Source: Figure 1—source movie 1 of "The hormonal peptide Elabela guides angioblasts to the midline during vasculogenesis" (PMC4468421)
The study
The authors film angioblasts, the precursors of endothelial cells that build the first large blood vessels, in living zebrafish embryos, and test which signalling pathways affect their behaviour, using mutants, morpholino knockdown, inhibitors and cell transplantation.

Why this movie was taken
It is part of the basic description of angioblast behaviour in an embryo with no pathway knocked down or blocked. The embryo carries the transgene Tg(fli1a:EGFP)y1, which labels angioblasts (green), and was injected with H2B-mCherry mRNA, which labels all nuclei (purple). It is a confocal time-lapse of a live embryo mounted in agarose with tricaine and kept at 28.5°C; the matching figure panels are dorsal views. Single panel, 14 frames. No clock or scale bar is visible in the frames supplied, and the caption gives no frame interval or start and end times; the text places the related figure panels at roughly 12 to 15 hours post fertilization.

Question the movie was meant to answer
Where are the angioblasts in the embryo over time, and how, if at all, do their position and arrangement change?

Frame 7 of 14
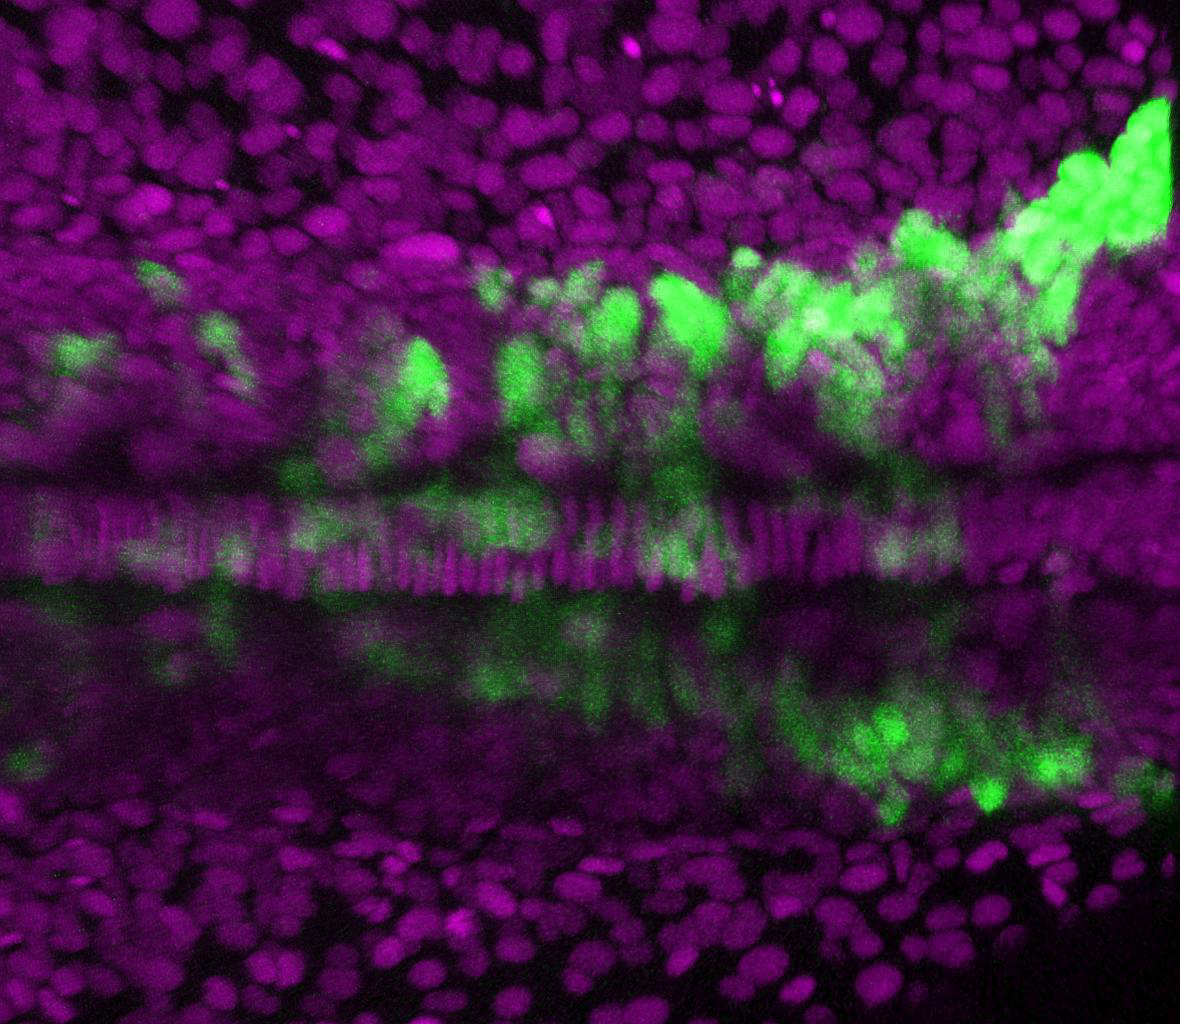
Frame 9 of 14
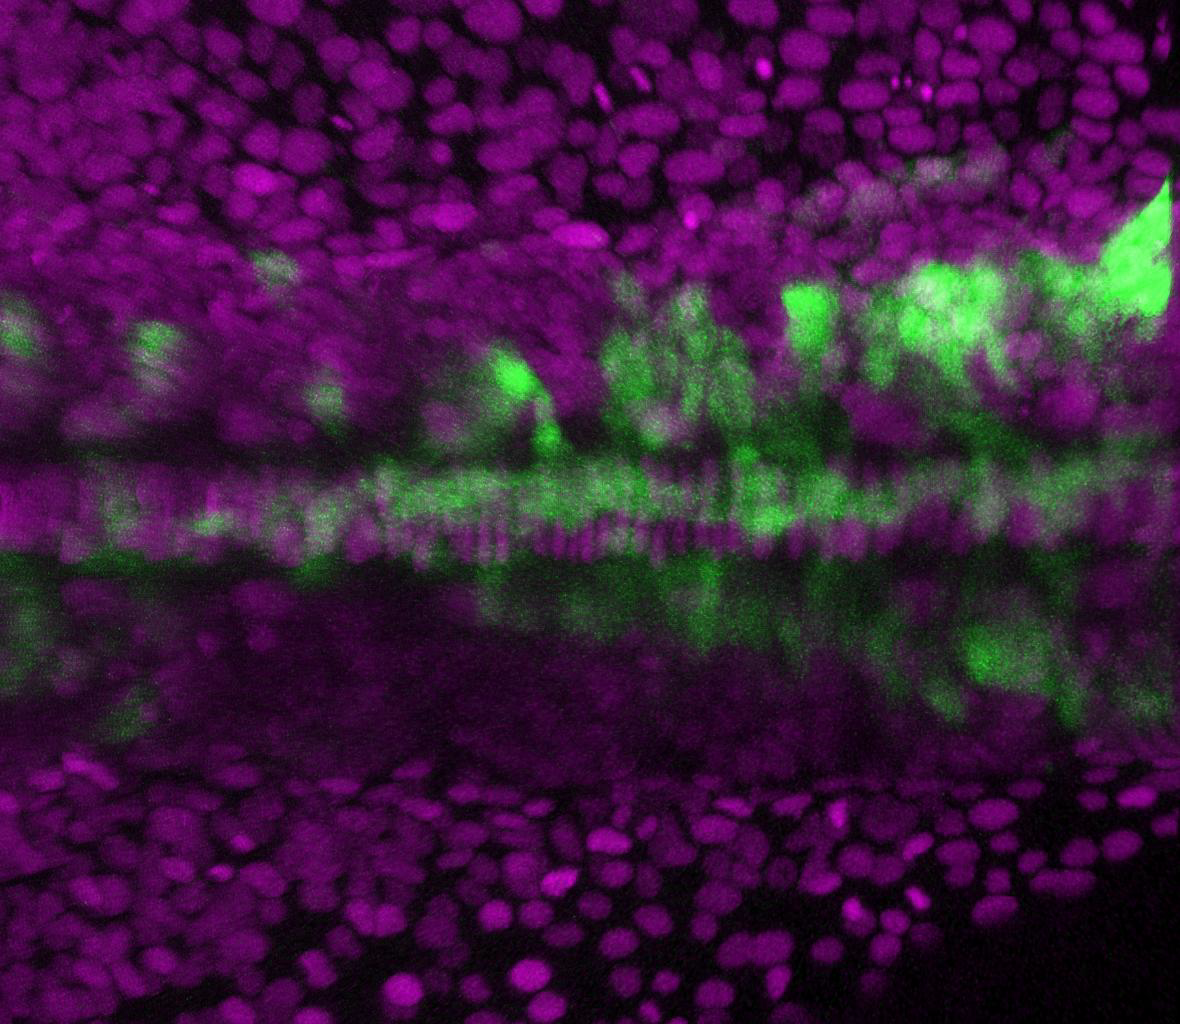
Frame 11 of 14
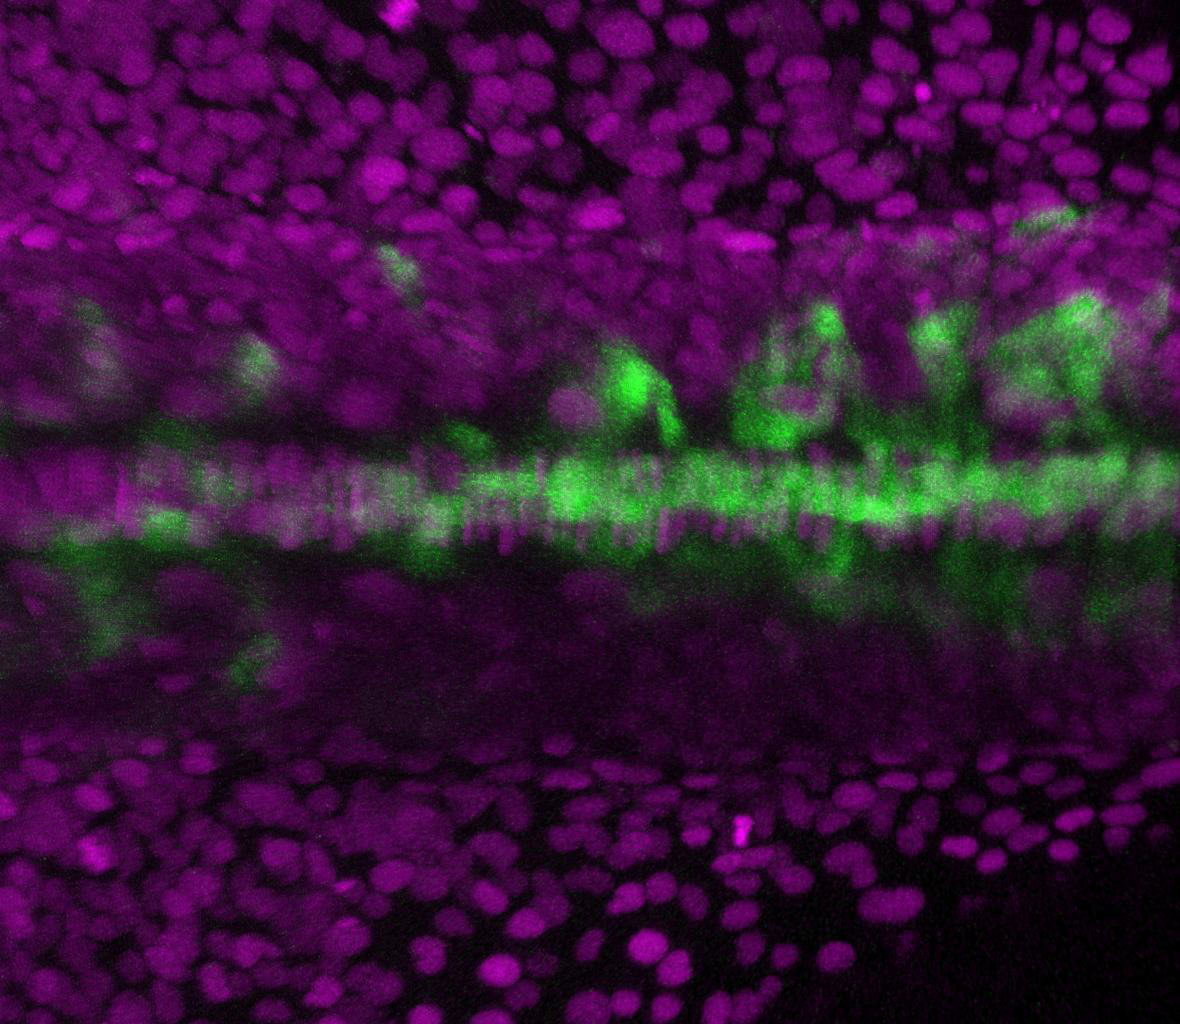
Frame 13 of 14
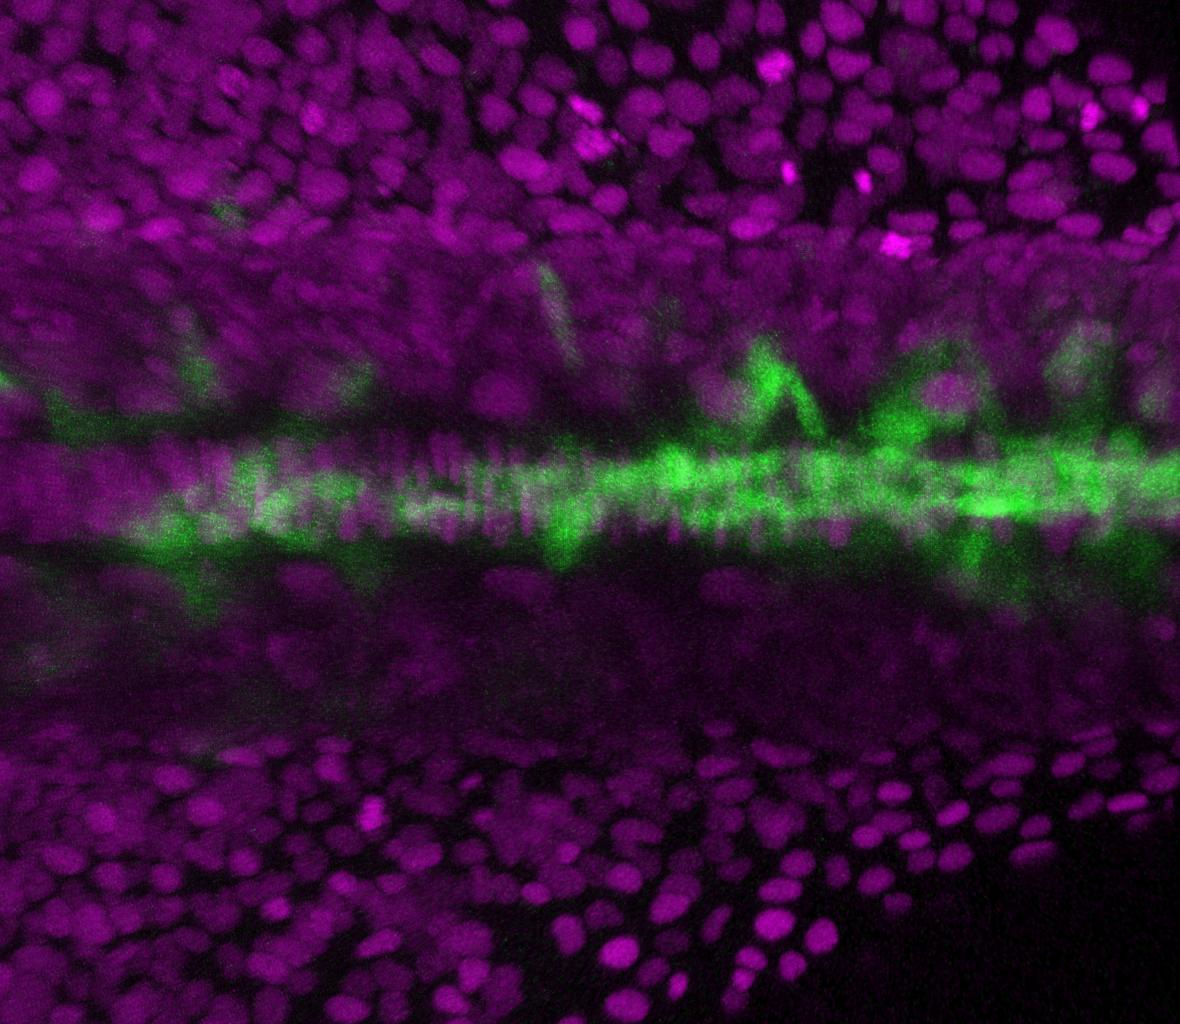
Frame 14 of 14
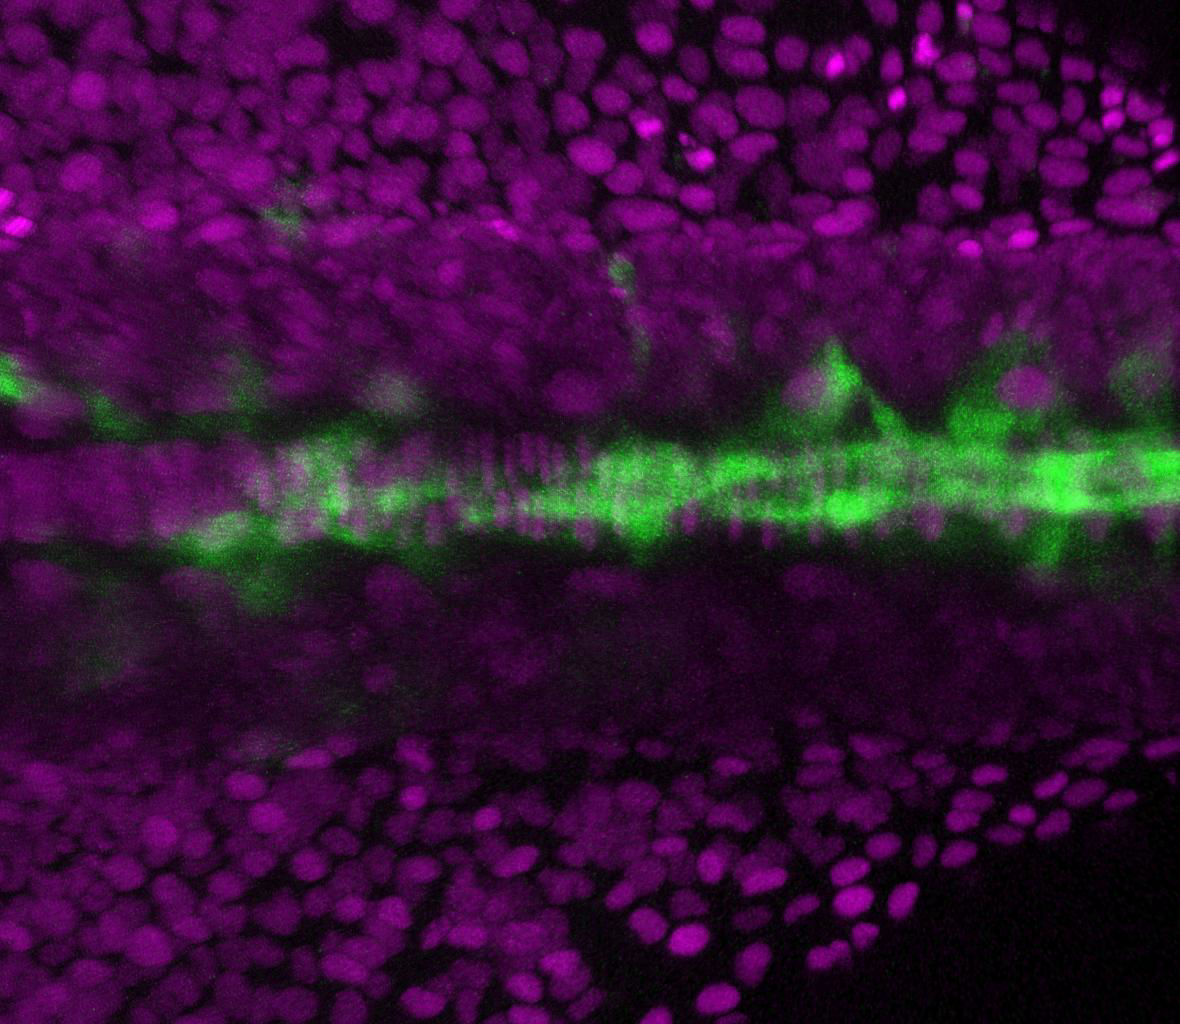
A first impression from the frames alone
Late angioblasts form arches around repeated unlabelled clumps. Seen: fli1a:EGFP outlines rounded groups of unlabelled nuclei, with signal on one or both sides and at the outer apex. The long-lagging straggler sits at such an apex, with signal reaching the cord along both sides of its clump. Similar clumps recur along the axis. Inference: they are probably ventral somite or early sclerotome cells that act as obstacles, scaffolds or local signal sources. The straggler may be delayed because it straddles one, not because its fate differs.

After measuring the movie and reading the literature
Segmental nuclei beside notochord; only one clear ring
In this one embryo, compact groups of unlabelled nuclei sit about once per body segment on both sides of the notochord, but late vessel precursors form a clear ring around only one of the four clumps scored, and the long-lagging cell sits behind its clump rather than over its top.

Three tests the claim needs cannot be run on this movie: a marker for the clumps, optical sections for depth, and removal of a clump to test delay. What follows is one embryo.

As precursors of the first vessels close on the midline, a few late GFP-positive cells remain beside the notochord. The first reader saw them arching over repeated groups of unlabelled nuclei and proposed that these groups hold them up.

The nuclear groups are real. About five or six lie along each flank, spaced 201 px (bright side) and 209 px (dim side), with partners about 18 px out of register. The period appears in 14 of 14 frame-flanks in frames 8-14 without picking bodies by hand, and tracked bodies drift together. With a scale borrowed from Video 1 this is about 55 µm, roughly one somite (inference). In 13 of 18 segment-frames the deepest notch of the notochord-somite gutter lies 0.74-0.83 of the way to the next body; if that is the somite boundary, bodies sit anteromedially. Anterior adaxial cells fit that place; ventromedial presclerotome remains possible.

A clear ring occurs at one of four scored sites, in frames 11-14. Two others are mixed, and the dim-flank partner has green on top of it. Sliding the positions along the axis gives as much flanking green on the bright side. Two results go the other way: the dim flank ranks 2-4 of 31 in frames 10-12, and the straggler's clump has a weak central dip in frames 8 and 10. In a projection, angioblasts under somites will sometimes outline nuclei above them, but that explanation is inferred.

The straggler does not sit at its clump's apex for most of the film. In frames 8-12 its brightest part lies about 0.3 segment behind, closing in only in frames 13-14. It has one strong leg, pointing away from the clump, and a dim haze on the other side. Why it is late is untested; a late start, or a somite-derived endothelial origin, are alternatives.

The source paper prints frames of this movie without comment on the bodies in what I read. It shows segmental somitic ela beside the notochord, so a local cue is not excluded. The nearest paper already has angioblasts passing under somites and sclerotome (PMC10495111); only the single ring is left as new.

Verdict: segmental nuclei confirmed, repeated arches mostly not, obstacle or delay role unsupported.

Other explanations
(1) Clumps are presclerotome at the angioblasts' own depth and cells deform round them: about 0.25. For: medial segmental position; the ring in frames 11-14; weak dips at the straggler's clump; dim-flank ranks in frames 10-12. Against: 3 of 4 sites fail the ring test; bright-flank shift test shows no excess; depth unknown.
(2) Straddling a clump delays the straggler: about 0.05, untested for cause. Against: its bright part lies 0.27-0.33 segment behind the clump in frames 8-12 and comes close only in frames 13-14. For: dim haze on the other side of the clump. It was already bright and lateral by frames 7-8 (by eye), so may simply have started late.
(3) Clumps are local cue sources: about 0.05. For: segmental somitic ela beside the notochord at 17 hpf, faint repeats at 12 hpf. Against: clumps not matched to ela spots; green not consistently centred on clumps.
(4) The straggler is a somite-derived endothelial cell, which follow the lateral-plate cells from the 12-somite stage (PMC10495111): about 0.1. Against: by eye it is already beside the lateral cells in frames 7-8; it was not tracked back to an origin.
(5) Noise or compression: rejected for the clumps (periodic, paired, trackable). Rivals 2-4 overlap with the others, so figures do not sum to one.

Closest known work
Nearest: PMC10495111 (passages opened). Same: lateral-plate angioblasts migrate under the somites/sclerotome and a few somite-derived endothelial cells follow late. What is left as new: a ring of fli1a signal around one segmental nuclear clump, in one embryo.
PMC8863375 (passages opened): somite shape change opens the ventral midline cavity; medial somite cells may be key. Differs: tissue scale, no clump or single-cell delay in passages read.
PMC3486873 (passages opened): anterior-most adaxial cells become muscle pioneers. Same position; no angioblasts.
PMC6235400 (passages opened): ventromedial sclerotome domain, cells leaving about 20 hpf. Alternative identity, later stages.
PMC4468421: source, above.

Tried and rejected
Axial-shift control for flanking green: no excess on the bright flank (rank 16-25 of 31), better on the dim flank in frames 10-12 (rank 2-4), not held in frames 13-14. Phase of green along the segment: inner-strip mean peak 0.05-0.35, just posterior to the body, but segments range 0-0.99 and few are independent, so not claimed. Two clumps per somite in frames 4-8: autocorrelation near zero or negative near 105 px, positive near 210 px, rejected. Direct view of somite borders: not clear enough, gutter notch used instead. Video 1: outlines but no nuclei.

